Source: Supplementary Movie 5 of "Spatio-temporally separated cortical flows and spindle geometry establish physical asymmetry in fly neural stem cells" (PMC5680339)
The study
The authors film neuroblasts, the neural stem cells of the Drosophila larval brain, as they divide into two cells of unequal size. They use live imaging, photoconversion, photobleaching and laser cutting to ask how Myosin distribution at the cell cortex is controlled during division.

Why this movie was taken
It is a membrane-marker comparison for experiments in which photoconverted Myosin was followed. An isolated, cultured third-instar wild-type neuroblast expresses Gap43::mEos, a membrane marker fused to a photoconvertible fluorescent protein. It was photoconverted at the apical cortex (purple box, at the top). Left panel: unconverted Gap43 (white). Middle: converted Gap43 (white). Right: merge, unconverted green and converted red. Frames are 9.6 s apart; the printed clock runs from -19.2 to 124.8 s. What time zero marks is not stated, but it is probably the photoconversion. Scale bar 5 µm.

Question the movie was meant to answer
Where is the membrane marker converted at the apical side found over time as the cell divides?

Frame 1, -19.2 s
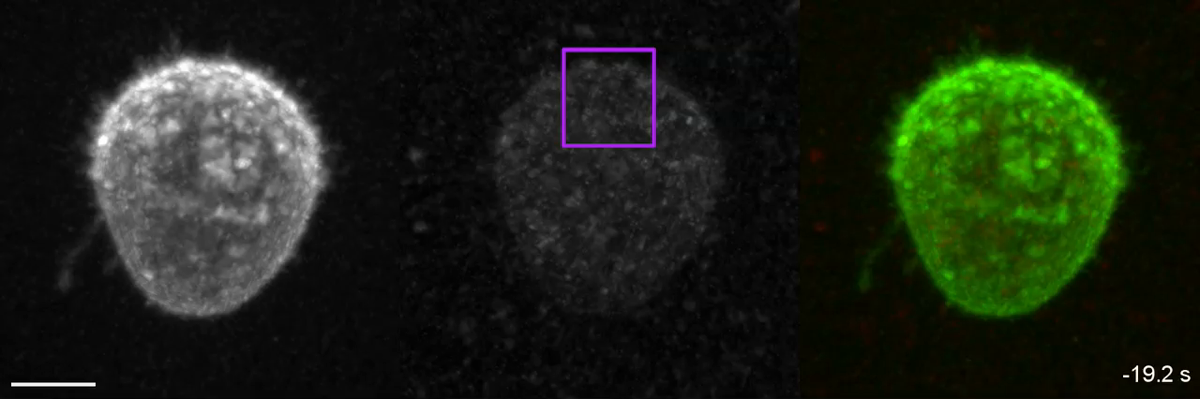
This neuroblast is dividing into a large apical daughter that stays a stem cell and a small basal ganglion mother cell. Its surface is a plasma membrane lying over an actomyosin cortex. Earlier work shows that in early anaphase, Myosin leaves the apical cortex first and the basal cortex later, so the apical side expands before the basal side and the furrow forms off-centre. Gap43 reports membrane rather than motor: its lipid-anchored targeting sequence inserts into the inner leaflet, where such probes usually diffuse sideways. Converting only the apical pool tests whether membrane marker from that site stays, spreads or is carried toward the furrow. That gives a reference for judging whether the movement of converted Myosin is specific to the cortex.

At -19.2 s the cell is already polarised in shape, with a broad apical dome tapering to a narrower basal end and no furrow yet, which probably places it near anaphase onset. Gap43 is richer over the apical half, where fine protrusions fringe the cell and bright patches suggest folded membrane; the basal surface is smoother and dimmer. Converted Gap43 is close to background, a faint speckle across the whole cell with no enrichment in the apical box, so almost all the marker is still unconverted and any later apical signal can be traced to that site.

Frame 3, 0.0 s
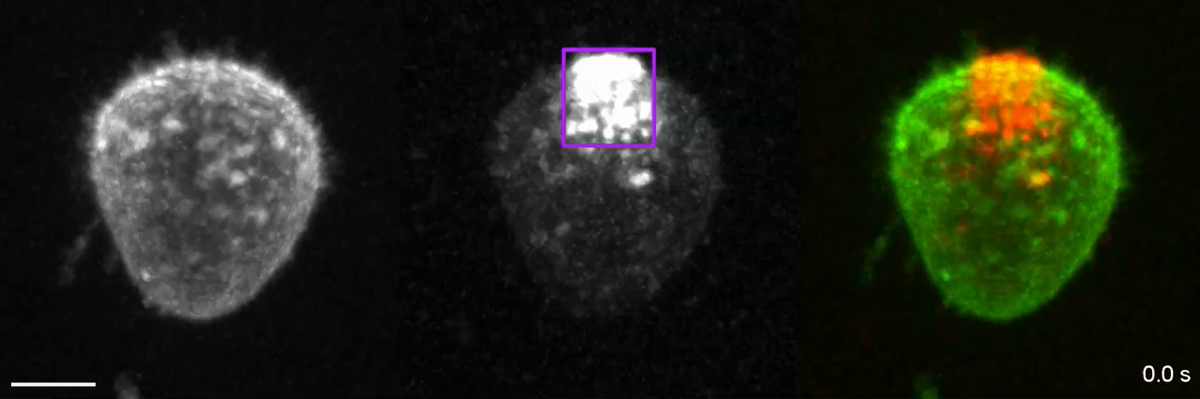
The neuroblast now carries a marked pool of membrane at its apical pole. Converted Gap43 is still near background at -9.6 s and saturates the box by 0.0 s, so the clock's zero is the photoconversion. This jump is the light pulse changing mEos, not Gap43 being recruited. Most unconverted Gap43 remains within the apical region, so the pulse converted only part of the pool.

The converted membrane forms a dense cap at the apical pole and breaks into patches deeper in the box, probably folds on the cell's near or far surface, or internal membrane. Most of it still respects the box edges, though a faint haze lies just outside and one bright spot sits about 2 µm basal to it. A compact patch of unconverted Gap43 already lay basal to the box at -19.2 and -9.6 s, and it drifts basally by about 0.7 µm into the spot's place. The spot therefore did not travel out of the box; stray light, or very fast entry of mobile marker, probably labelled a patch already there. The cell keeps its tapered outline with no furrow, so the marked membrane starts from the apical side before visible ingression.

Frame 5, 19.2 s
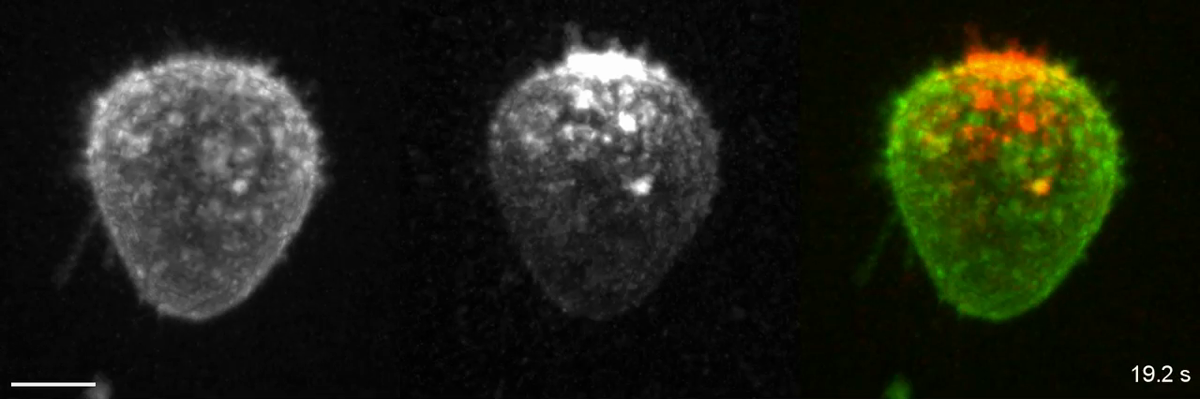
The marked membrane is mixing sideways into the surrounding apical surface while its source stays in place. Within 9.6 s converted Gap43 has passed the box edges, and by 19.2 s a graded haze reaches the cell's flanks, highest near the apical pole and low basally. It has also filled the fine protrusions above the pole, so their membrane is continuous with the cap. A gradient reaching several micrometres in under 20 s, with no cleared pole or moving band, fits lateral diffusion of a lipid-anchored protein better than flow toward the equator. Saturation hides how much the cap itself has lost.

The patches deeper in the box thin out to a few bright clusters, probably as freely mobile marker leaves while folds or internal membrane hold the rest. The spot basal to the box holds still until 9.6 s, then moves about 0.6 µm basally by 19.2 s in both marker forms, while neither pole moves appreciably. Some discrete membrane may therefore travel separately from the spreading marker, though one step is weak evidence. The cell still has no furrow, so this spread precedes visible ingression.

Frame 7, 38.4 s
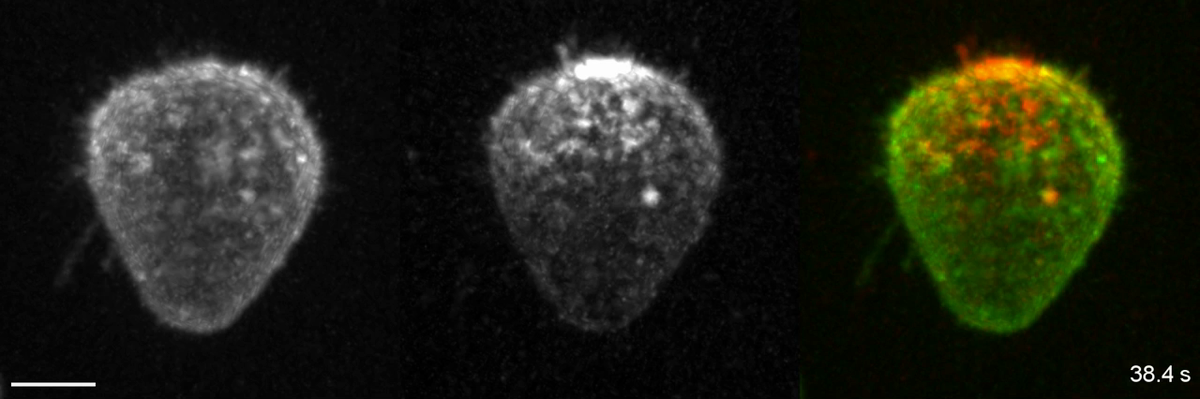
The converted membrane pool keeps draining from the apical pole into the surrounding surface. The saturated Gap43 cap narrows from its edges and thins, showing a loss that saturation hid earlier, while the apical flanks brighten and a faint basal outline starts to emerge. The signal still falls from pole to base, without a band at the equator, so lateral diffusion remains the best explanation. The bright clusters beneath the cap soften into a finer mesh, so any trapping by folds or internal membrane is probably temporary, though the clusters could also be leaving focus.

The basal pole advances about 0.7 µm and the apical pole shifts about 0.3 µm the same way, so the neuroblast lengthens slightly, probably an early stage of anaphase elongation. The isolated converted spot moves a similar distance basally, so it may simply be riding with the cell rather than being transported. No furrow is visible, so marker spread still precedes ingression.

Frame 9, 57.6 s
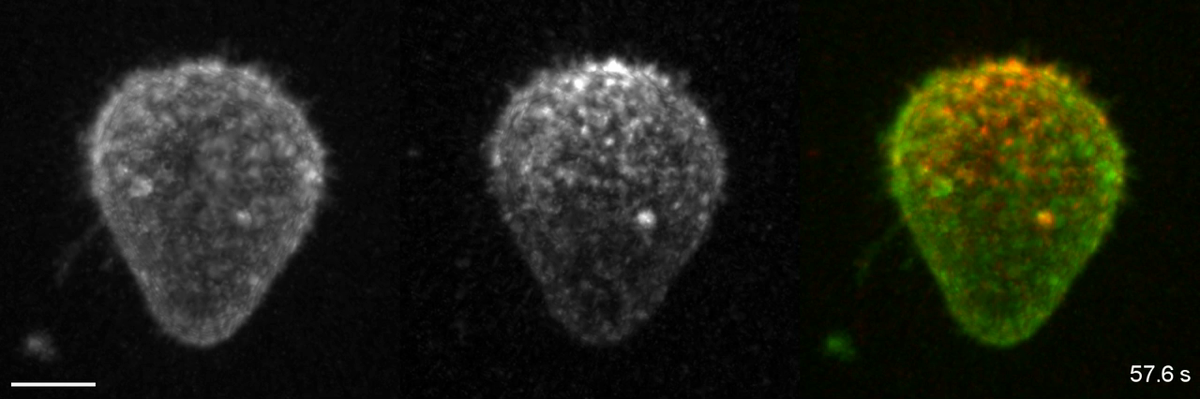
The apical membrane pool has largely lost its sharp source, while discrete membrane patches move basally. The saturated Gap43 cap breaks up by 48.0 s and is reduced to a few bright points and protrusions by 57.6 s, as the apical half fills with finer, more even speckle and the basal outline becomes slightly clearer. Signal still falls from pole to base with neither a cleared apical zone nor an equatorial band, so the bulk marker is probably mixing mainly by diffusion. The patches at the deep edge of the converted region shift basally by 48.0 s and then disperse, supporting temporary rather than stable trapping.

Elongation continues mainly at the basal end: that pole advances about 0.8 µm while the apical pole hardly moves, and the flanks taper more steeply without a distinct furrow. The isolated spot moves about 1.3 µm basally, farther than the basal pole, so riding with the elongating cell no longer explains it. A second patch on the opposite flank, richer in unconverted Gap43, moves about 1 µm the same way. Two patches moving in parallel suggest membrane folds or domains carried by surface flow, as reported in neuroblasts after anaphase onset (PMC8174105); internal vesicles remain possible. The bulk marker does not leave the pole with them.

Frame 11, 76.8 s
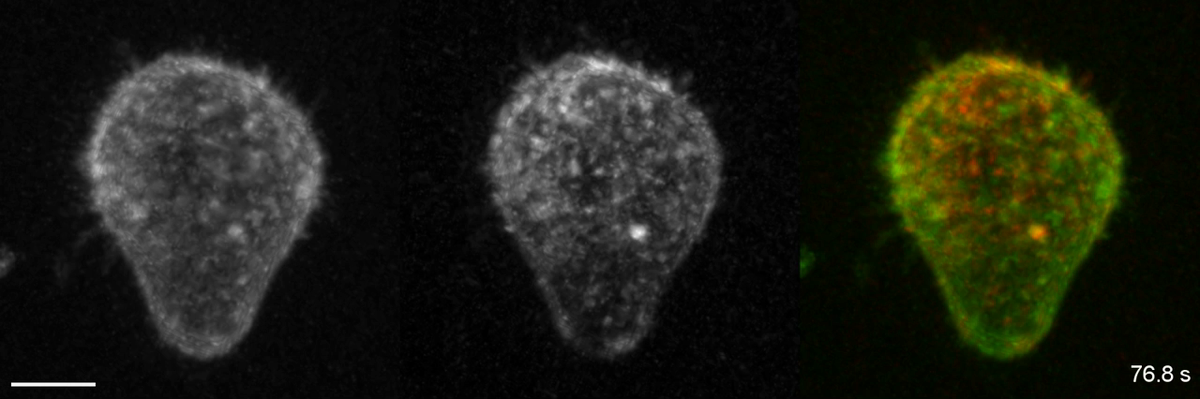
The neuroblast begins to narrow on its basal side while its converted membrane settles into a long, smooth gradient. The flanks, still straight at 67.2 s, bend inward by 76.8 s, leaving a rounded apical part and a narrower, nearly parallel-sided basal end. This is probably the first sign of the off-centre furrow, with the actomyosin cortex constricting there, although Myosin itself is not labelled. The basal pole advances about 0.7 µm and the apical pole now moves about 0.3 µm the opposite way, so both ends contribute to elongation.

Converted Gap43 loses its last saturated apical points, and a thin outline reaches round the basal pole. Relative to unconverted marker it is still about twice as abundant apically as basally, so mixing is far from complete. It shows no clear band at the narrowing flanks, as expected if diffusion outpaces any cortical drag. Discrete patches behave differently: the isolated spot moves about 0.9 µm basally, mostly before 67.2 s and then partly sideways, while the patch on the opposite flank moves about 1.5 µm basally. Their continued basal travel strengthens the case for surface flow carrying folds or domains while the bulk marker spreads through it.

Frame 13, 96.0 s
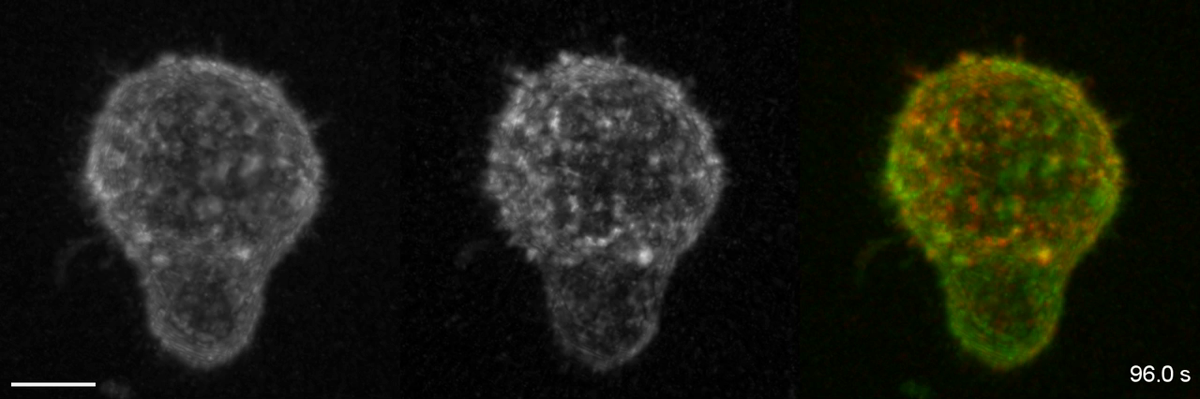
The neuroblast is now dividing its surface into two unequal domains as its furrow takes shape. Distinct shoulders form on the basal side, the neck narrows by about 1 µm, and the basal end becomes a blunt lobe. Constriction at the neck plus a relaxing basal cortex would explain this, fitting the later basal Myosin loss known from other work. The basal pole advances about 0.4 µm then 0.2 µm, so elongation is slowing.

The smooth pole-to-base gradient of converted Gap43 turns into two plateaus: its share of the marker is now nearly even across the apical domain and drops by more than a third across the neck into the basal lobe. By 96.0 s a broken row of converted patches lies just apical to the neck. The isolated spot has moved about 1.4 µm basally to join it, and the patch on the opposite flank has moved a similar distance toward the other shoulder. Membrane folds or domains are probably collecting there by surface flow, but the row adds only modestly to the bulk marker, which still covers the apical surface with no cleared pole.

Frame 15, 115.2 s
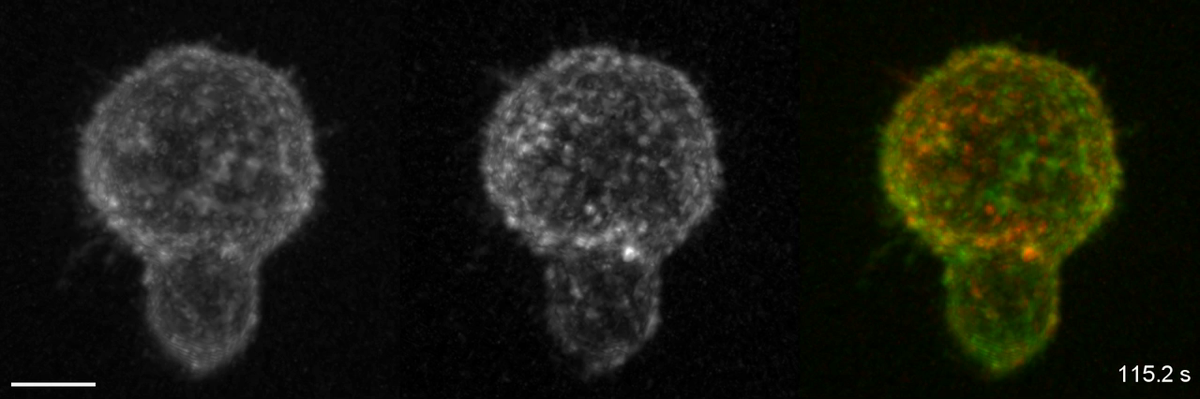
The furrow now separates two rounded compartments, so the neuroblast has moved from shaping its furrow to closing it. The neck tightens from about 7.2 to 6.7 µm at its narrowest, and the underside of the large apical domain flattens until it meets the basal lobe at a sharp angle. A contractile ring tightening between softer poles would explain this. The apical pole moves outward by about 0.7 µm, mostly after 105.6 s, while the basal pole advances only about 0.3 µm, so the future neuroblast is rounding up as the ring closes.

Converted Gap43 covers the whole apical surface evenly and dimly lines the basal lobe, which stays proportionally richer in unconverted marker, so mixing is still incomplete across the neck. The patches beside the neck change shape and blur at 105.6 s, but the band itself persists and is brighter than the surface just apical to it at 115.2 s. Unconverted Gap43 is raised there too, so this is probably folded or domain-rich membrane, plus the edge-on view of the flattened underside, rather than selective capture of apical marker. The bright spot and the opposite flank patch both stop moving basally, and the spot shifts inward with the neck, as though held in furrow membrane.

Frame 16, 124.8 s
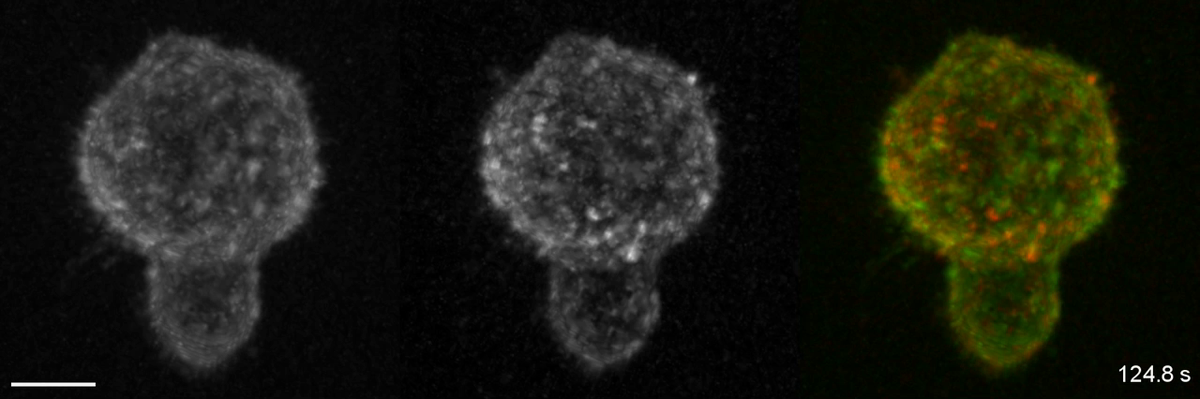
The neuroblast's large apical domain bulges at its pole while the furrow hardly changes. The apical surface moves outward by about 0.6 µm in 9.6 s, giving a blunt, angular corner with a straightened flank, while the basal pole retreats by about 0.3 µm and the neck narrows by no more than about 0.3 µm. Pressure raised by the contracting ring is probably pushing out a weak patch of apical cortex, as polar blebs do in other dividing cells, though cortex is not labelled here.

Converted Gap43 lines this bulge but looks dimmer there, as does unconverted marker, perhaps because folded membrane is being smoothed out. The individual patches beside the neck rearrange, but a modest band of both marker forms remains, and the bright spot dims and draws out into a short apical-pointing streak, as a deforming fold might.

By the movie's end, apically converted marker covers the whole apical domain and, more weakly, the basal lobe, with no cleared pole. Only a small share of it lies in the band beside the neck. Lateral mixing therefore accounts for the bulk marker, while surface flow probably carried discrete patches toward the furrow; division is still incomplete.

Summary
The neuroblast divides into a large apical daughter and a small basal one by placing its furrow off-centre, and its plasma membrane must follow that change of shape. In other work, Myosin leaves the apical cortex before the basal cortex; here only membrane is labelled. At -19.2 s the cell is tapered and furrowless, with Gap43 richer over its folded, protrusion-fringed apical half. Photoconversion at 0.0 s marks an apical membrane pool. By 19.2 s this marker grades down the flanks, and by 57.6 s the saturated cap has mostly dispersed and the marker dimly reaches the basal outline. The cell lengthens mainly by basal advance, narrows on its basal side at about 76.8 s and has clear shoulders by 96.0 s. By 115.2-124.8 s a neck about 6.7 µm wide joins two unequal compartments, and the apical pole bulges. Division remains unfinished. Two motions run together: the bulk marker spreads, best explained by lateral diffusion within a continuous membrane, while discrete membrane patches move basally and stop beside the neck, probably carried by surface flow over the contracting cortex.

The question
Apically converted Gap43 disperses over the whole apical surface and, more weakly, onto the basal lobe. It neither stays as a cap nor clears from the apical pole. By 96.0 s its share of the marker is nearly even across the apical domain, but drops by a quarter to a third or more across the neck through 124.8 s. A modest band just apical to the neck persists from 96.0 to 124.8 s; it holds only about 14% of the converted signal on 11-13% of the projected area, and unconverted marker is raised there too. In the companion Myosin movie (Supplementary Movie 2), by contrast, apically converted Myosin empties from the pole and gathers in a strong furrow band. In Supplementary Movie 6, laterally converted Gap43 also spreads over the cell. The movie therefore answers the question clearly for the bulk marker. Early saturation hides the initial loss, mixing across the neck is incomplete at the end, and this is one cell.

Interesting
A bright spot carrying both marker forms moves about 4 µm basally between 19.2 and 96.0 s, and a patch on the opposite flank moves about 5 µm over the same time; both then stop beside the neck. The spot already lay basal to the box before the pulse. The parallel motion is fairly clear. Basally directed movement of membrane domains in anaphase is known in neuroblasts (PMC8174105), so surface flow is the likeliest cause, but internal vesicles are not excluded. Myosin co-imaging, an endocytic dye and Myosin inhibition would help separate these.

The basal lobe stays proportionally richer in unconverted marker at 96.0-124.8 s, with a step at the neck rather than a smooth gradient. Distance and limited time may suffice, but the neck could slow exchange. The step is fairly clear, a barrier speculative: some marker does enter the lobe. Photobleaching the lobe before and after furrowing, compared with a diffusion model on the real cell shape, would test it.

Unconverted Gap43 also loses its apical enrichment, from about 1.7 times the basal level at -19.2 s to near parity at the end. Even bleaching would not change this ratio, and conversion removed only a small part of the apical pool. Apical membrane enrichment and protrusions are known to fall after anaphase onset (PMC10331462), so folded membrane may be a reserve for apical expansion; confidence in that use is low to moderate. Volumetric imaging of surface area, with actin perturbation, would test it.

